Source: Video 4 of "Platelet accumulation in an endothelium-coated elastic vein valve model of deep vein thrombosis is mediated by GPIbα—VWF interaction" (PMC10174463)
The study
The authors build a microfluidic vein-on-a-chip, a PDMS channel (300 µm wide, 120 µm high) with a valve of PEGDA leaflets, lined with human umbilical vein endothelial cells (HUVECs). They perfuse it with human blood and test how leaflet flexibility and platelet or endothelial treatments affect platelet behaviour at the valve.

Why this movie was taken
It is the thrombin condition. Washed human platelets were treated with thrombin (0.1 U/ml, 5 min), labelled with Calcein Red-Orange (bright signal), returned to citrated whole blood and perfused at 37°C through a symmetrical valve (both leaflets flexible, not identically). Flow was pulsed at 1 Hz (0 to 120 mbar) against constant backflow. Single greyscale view of the channel and valve leaflets; the printed clock runs from 04:56 to 12:28 min, although the paper states 5 min of perfusion. Scale bar 100 µm.

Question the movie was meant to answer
How do thrombin-treated platelets behave around the valve under pulsatile flow, and where, if anywhere, does their signal change over time?

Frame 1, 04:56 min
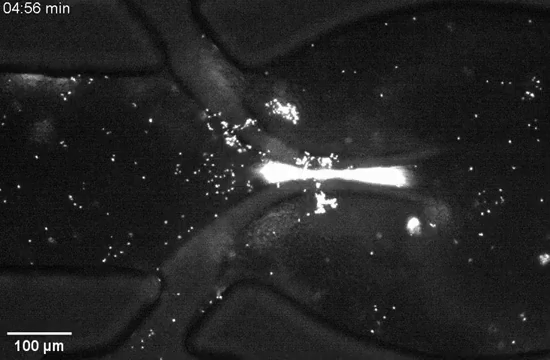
This is a simplified venous valve: two flexible PEGDA leaflets slope from opposite walls of a HUVEC-lined channel, then run almost parallel downstream, leaving a narrow slit between them and a sheltered pocket behind each. In a vein, forward pressure parts the leaflets and backflow presses them together. Here the 1 Hz pulse against constant backflow imitates that cycle, and in an earlier version of such a chip paired vortices formed behind the leaflets (PMC7497694).

The probe is the platelet. In other work, thrombin acts through PAR1 and PAR4 to raise platelet calcium, release granules and drive aggregation (PMC8511449), largely by switching integrin αIIbβ3 to its fibrinogen-binding form. The question is where such primed cells collect.

By 04:56 they are already unevenly distributed. Calcein-labelled platelets sit singly or in small groups across the channel, but gather into clusters on the upstream face of one leaflet, in its pocket, and partway along both leaflets, about 200 µm short of their faint free ends; a compact clump lies further out in the other pocket. The strongest signal fills the slit, pinched where the leaflets come closest. This is probably a packed platelet aggregate lodged in the orifice, but it is saturated, and one frame cannot exclude labelled cells merely passing through. Faint patches on the leaflets may be endothelial cells or out-of-focus material.

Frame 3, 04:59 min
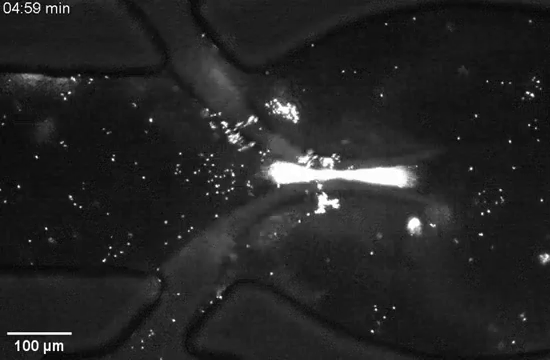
The valve stays shut and only begins to open at 04:59, so the thrombin-treated platelets have not yet been tested by forward flow. Single platelets and small groups on the channel surfaces keep their positions, as does the compact clump in the pocket and another at the far downstream edge. With the valve closed the blood hardly moves, so holding still does not yet prove adhesion. If they are attached, thrombin-primed αIIbβ3, bridged by fibrinogen or von Willebrand factor, could anchor them to the endothelium or to exposed matrix, but neither is labelled.

The material in the orifice also persists with its pinched waist, which favours a lodged mass over labelled cells streaming past. It does move: its upstream end sits roughly 10-15 µm further downstream, its other end about 5 µm, and the platelets on the upstream face of one leaflet shift the same way and look streaked. Forward pressure is probably starting to bend the leaflets, carrying the attached platelets and the aggregate with them. This is the beginning of a beat rather than growth or lasting displacement.

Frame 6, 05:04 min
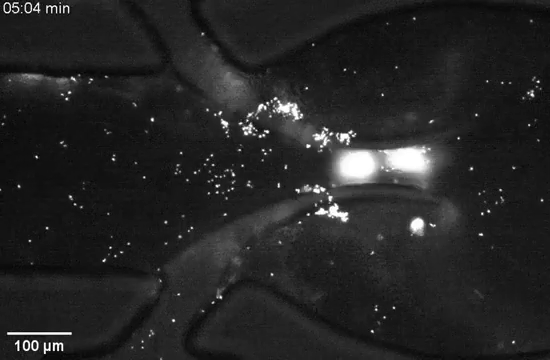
The valve now opens, and the aggregate in its orifice relaxes without washing away. The leaflets part to leave roughly 60 µm between them, and the platelet clusters partway along them swing outward with them, which supports firm attachment to the leaflets. The orifice mass changes from a squeezed spindle of about 230 µm to two rounded, hazy lobes spanning about 150 µm, mainly because its upstream end moves about 110 µm downstream while its downstream end moves about 35 µm. It therefore behaves like a soft plug that closing leaflets stretch along the slit, with the haze suggesting depth beyond the focal plane. Platelet cohesion through αIIbβ3, possibly with fibrin, probably holds it together, while adhesion to a leaflet may retain it; neither is labelled.

Forward flow is the first real test of adhesion. Single platelets on the channel surfaces and the clump in the nearby pocket stay, so these are attached, but the clump at the far downstream edge has gone and was loose. Valve and plug hold the same open posture at 05:02 and 05:04. Net growth is not shown.

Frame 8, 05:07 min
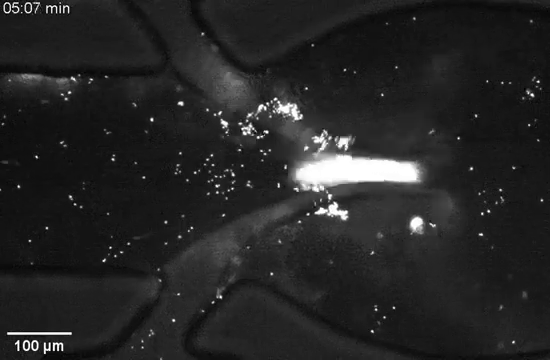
The valve is starting to close again, probably under backflow, and the platelet aggregate deforms with it. The first leaflet to move is the more mobile one: the platelets attached along it shift about 5 µm toward the midline and look smeared, so the leaflet was probably still moving during the exposure. Clusters on the opposite leaflet shift by less than 2 µm, which suggests that this leaflet is stiffer, more restrained or later to respond.

The two hazy lobes, unchanged at 05:05, become one continuous band about 195 µm long. Its upstream end extends about 65 µm while its downstream end retreats only about 15-20 µm. This partly restores the earlier elongated shape, supporting a cohesive, deformable plug that the leaflets squeeze and release. Backflow may also pull it upstream. The larger bright area is not evidence of recruitment, because the signal is saturated and compression spreads it. The clump in the nearby pocket and most single platelets stay attached.

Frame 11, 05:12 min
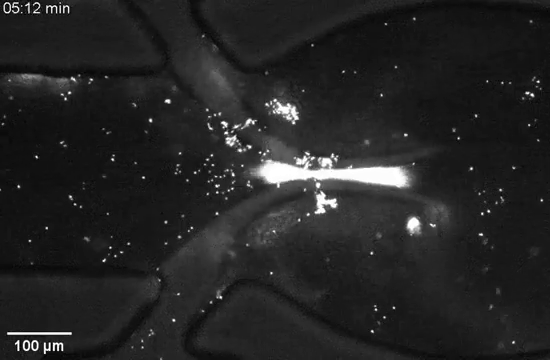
The valve finishes closing, squeezing the orifice aggregate back into a spindle. Both leaflets now swing in and upstream, probably under backflow. The clusters partway along the more mobile leaflet travel about 40 µm, while those on the opposite leaflet move about 25 µm, so the second leaflet is less mobile rather than fixed. The aggregate lengthens from about 195 to 240 µm and its waist narrows to roughly 15 µm. Most of the extension is again upstream. This nearly restores its 04:56 shape, so the changes so far are largely reversible deformation, with no clear evidence of growth.

Closure also separates two platelet populations. Platelets on the mobile leaflet's upstream face and luminal side ride with it, but the neighbouring dense cluster in its pocket shifts by less than 2 µm, so it is probably anchored to the channel surface rather than the leaflet.

Valve and aggregate match at 05:10 and 05:12. Opening, holding and closing have followed each other in order over consecutive frames, so they probably trace a single beat. The printed clock then makes that beat far longer than the 1 s set at the pump, so the clock may be stretched.

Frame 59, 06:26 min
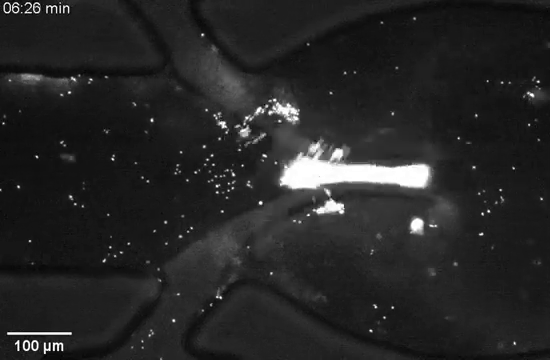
The orifice aggregate has probably gained or taken in material on its downstream side, while remaining trapped and deformable, but the change happens out of view. Through 05:51 it repeats the same open span of about 150 µm and closed length of about 235 µm. At 05:52 many separate surface platelets appear or vanish in a single step and the plug is suddenly larger, so the movie probably joins two short recordings there. Afterwards it spans about 175 µm open and 255 µm closed, its downstream end reaches 20-25 µm further and is wider, and none of this grows clearly over the next few beats. Saturation and material shifting from other depths still limit certainty. Primed platelets could join through αIIbβ3. Citrate limits new coagulation, but residual thrombin might still form fibrin.

A bright deposit also thickens on the luminal face of the less mobile leaflet, from about 330 to 500 µm² of signal, so the leaflets can capture platelets too. Pocket clusters change little. A loose clump beyond the valve lingers during closure but is gone after reopening. At 06:26 the mobile leaflet is swinging inward again, smearing its attached platelets.

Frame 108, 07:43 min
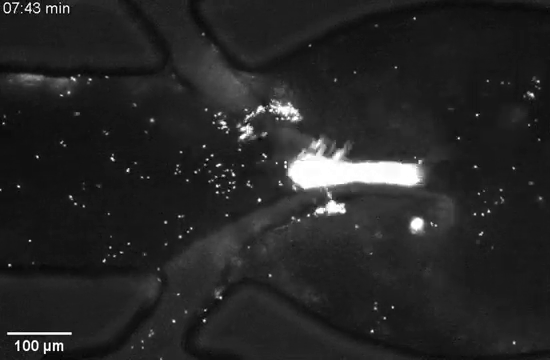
The orifice aggregate stays trapped and pliable, but its downstream growth has not continued. A second joint between recordings falls near 07:02, and beyond it the closed plug is shorter, about 230-235 µm against 255 µm, with its downstream end drawn back about 15 µm, although its waist remains about 20-25 µm thick. With the leaflets open its two hazy lobes still span about 175-180 µm, as before. They now separate with a dimmer gap between them, so platelets are probably being rearranged within the plug, or moved out of focus, more than added.

The bright deposit on the luminal face of the less mobile leaflet is largely gone after the joint, from about 500 to 170 µm² of signal. Leaflet-bound platelets can therefore be lost as well as gained, perhaps stripped by flow or taken up by the plug; neither is seen happening.

The mobile leaflet's platelets smear at the same closing stage of each beat, about ten frames apart, as expected of a leaflet moving quickly during one exposure. Other platelets on the leaflets, in the pockets and on the channel surfaces largely hold their places, so firm adhesion survives these beats without obvious recruitment.

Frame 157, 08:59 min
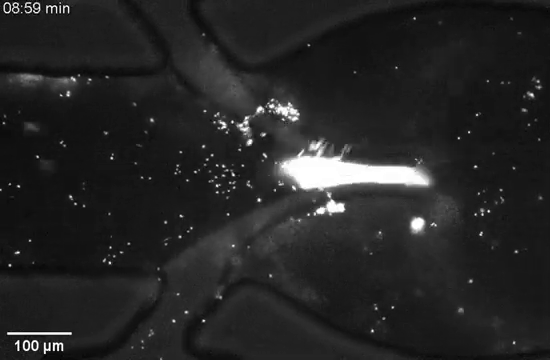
The orifice aggregate is still trapped, but it stretches further out of the valve when the leaflets part. After another joint between recordings near 08:14, it spans about 205 µm open, against 180 µm before. Its downstream lobe bends around the end of the less mobile leaflet toward that pocket, joined to the upstream lobe by a dimmer bridge.

The clearest change then happens over consecutive beats. At 08:17 the nearly closed plug is about 255 µm long with a flared downstream end. It stretches out at the next opening, and by 08:30 that end has drawn back about 60 µm and thinned from about 40 to 25 µm, while the upstream end lies about 35 µm further upstream. In later openings the distal lobe bends some 30 µm deeper toward the pocket, yet closure draws it back, so it remains tethered. Forward flow is probably pulling on a viscoelastic platelet mass whose αIIbβ3 links, perhaps with fibrin, yield and rearrange without parting. Stretching and redistribution explain this better than new capture. No piece is seen leaving, although loss out of focus is possible.

Platelets on the leaflets, in the pockets and on the channel surfaces mostly stay anchored, without clear recruitment.

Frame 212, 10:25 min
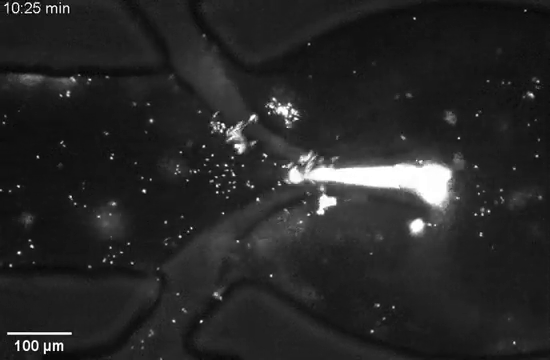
The orifice aggregate now carries an overhanging downstream cap and has probably grown, again between recordings. The change appears in one step at 09:26, together with changes in platelets across the field. Closed, its formerly broad upstream part is a thin tapered stem. Its downstream end lies about 75 µm further out, level with the leaflets' free ends, and has widened from roughly 30 to 65-70 µm. Open, it measures about 240 µm along its length, and its distal part bends almost at right angles around the less mobile leaflet into the pocket; the dimmer bridge has filled in. Forward flow probably pulls the cohesive platelet mass outward, and recirculation may fold it. Over the next four or five beats the cap does not enlarge and retracts intact at each closure.

Hazy labelled clumps are unusually plentiful during these closures and are replaced after opening. They could supply material, though none is seen joining.

The leaflets have also recruited platelets: an extra row lines the luminal side of the more mobile leaflet, its upstream-face cluster is denser, and a new bright deposit sits on the opposite leaflet. Pocket clusters remain largely stable.

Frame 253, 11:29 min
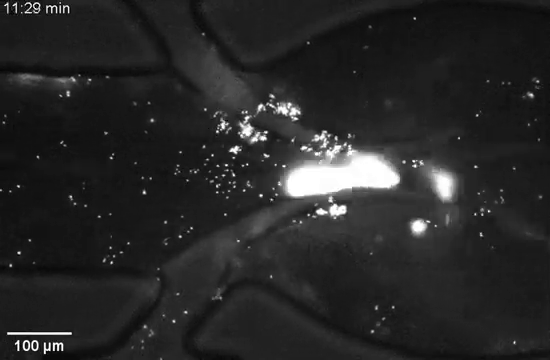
The orifice aggregate has lost its flared cap and become a thicker rod, and a large detached platelet aggregate appears just beyond it. The cap vanishes between recordings, at 10:38, so shedding and folding back cannot be told apart. Closed, the plug's distal end lies about 60 µm further upstream by 11:24, its upstream end about 30 µm further back, and the thin stem has thickened. Open, it still reaches into the pocket, about 205-235 µm along its bend.

From 10:48 to 10:56 a saturated body about 80 by 70 µm lies beside the plug's distal end. It drifts upstream as the valve closes, hovers while it stays shut, then streaks away downstream at 10:58 as forward flow resumes. It is free of the valve, and is either a shed piece or an aggregate already circulating; its origin is not seen.

The plug's own end also looks fragile. Early in opening, at 11:13 and 11:29, a lobe about 30 µm across stands 25-55 µm beyond the main body, yet rejoins it when the valve is fully open or closed. A strand of platelets or fibrin may tether it, or the link may arch out of focus.

Small platelets stay on the leaflets as the plug slides past, so these adhere independently, and the pocket clusters hold.

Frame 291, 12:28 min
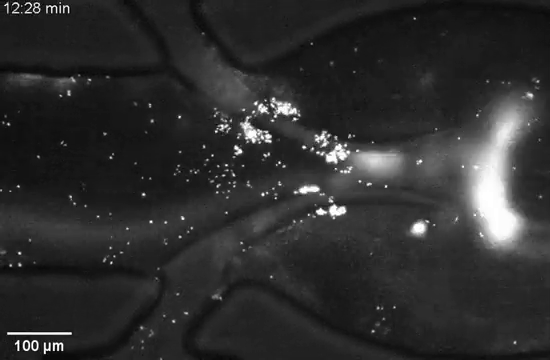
The orifice aggregate has come out of the valve, the first displacement that leaflet motion cannot explain. At 11:49, after another joint between recordings, it is abruptly larger: about 310 µm long closed against 240 µm, with about 40% more saturated area and its flared cap back. New capture, unfolding or refocusing could each contribute.

During the closure at 12:17-12:24 the blood fills with labelled clumps up to tens of micrometres across, upstream and downstream, far more than in any earlier closure, so large platelet aggregates are circulating. As the valve reopens at 12:25 the plug stretches to about 330 µm with a ragged distal end. In the next frame it lies as a curved band about 220 µm long across the channel beyond the leaflets. Forward flow probably stretched the cohesive platelets until their hold slipped or yielded.

The band drifts only about 10 µm from 12:27 to 12:28 while blood upstream still streaks, and haze trails back to a patch about 50 µm long left between the leaflets. A strand of platelets or fibrin may therefore still tether it. This resembles incipient embolization, but complete release is not shown.

Platelets on the leaflets and in the pockets stay put, confirming independent adhesion. Those on the more mobile leaflet's upstream face now cover about twice their early area.

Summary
In this model vein valve, pulsed forward flow parts two flexible leaflets and backflow presses them together. Thrombin-treated platelets met this cycle in two forms. Single platelets and clusters stayed attached to leaflets, pockets and channel surfaces, while a large, saturated mass, probably a platelet aggregate, was already lodged in the slit between the leaflets at 04:56. Closing leaflets squeezed it into a spindle extending upstream, and opening let it slide downstream and relax, so changes within a beat were largely reversible.

Its lasting changes mostly appear as steps between joined recordings: longer downstream at 05:52, a flared cap at 09:26, cap lost at 10:38, cap back and much larger at 11:49. Closed length went from about 235 µm to 310 µm and saturated area roughly doubled. A detached aggregate about 80 µm across hovered beyond it and was swept away at 10:48-10:58, and many clumps circulated at 12:17-12:24. By 12:27 the plug had left the slit and lay across the channel downstream, perhaps still tethered. No molecule holding it together was labelled.

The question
Partly answered. Labelled platelets concentrate at the valve: on leaflet surfaces, in pocket clusters and above all between the leaflets, already at 04:56. Afterwards the signal changes mainly there, through cyclic deformation (04:56 against 05:07), stepwise downstream enlargement (05:52, 09:26, 11:49) and displacement (12:28). The more mobile leaflet's upstream-face deposit roughly doubles in area, while the pocket clusters hardly change.

Growth is likely but its size is uncertain, because the signal is saturated, focus varies and the steps fall out of view. The movie misses the aggregate's formation and ends before release is confirmed. In the companion movie of unchallenged platelets (S1), platelets also build up along and between the leaflets, so a deposit there is not by itself a thrombin effect.

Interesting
1. The aggregate stretches, recoils and finally leaves largely as one body, with a small patch left behind, so its anchorage probably fails before its cohesion. In an earlier chip of this kind, clots on stiff leaflets detached at a critical size and formed again (PMC7497694). αIIbβ3 may not be the only link: in the companion movie with thrombin plus eptifibatide (S5), a large tethered mass still forms. I am moderately sure. Labelling fibrin and von Willebrand factor, and imaging past 12:28, would test it.

2. Leaflet-bound platelets stay when the aggregate leaves, and deposits on both leaflets change between recordings. Small adherent deposits may be residual anchors that seed new thrombi. Their persistence is clear, but their role is a guess. Endothelial-gap staining and continued perfusion would help.

3. The printed clock probably does not give the true frame interval. A beat takes about ten frames here and in three companion movies, although their clocks print 0.5 to 1.6 s per frame, and loose clumps hover through a whole closed phase, so single beats are followed frame by frame. Attached platelets switch abruptly every 45-46 frames, so this is probably a set of short recordings, each of four or five beats, joined end to end. At 1 Hz the frames would be about 0.1 s apart and the plug's expulsion would take about that long. The original frame times would settle it.

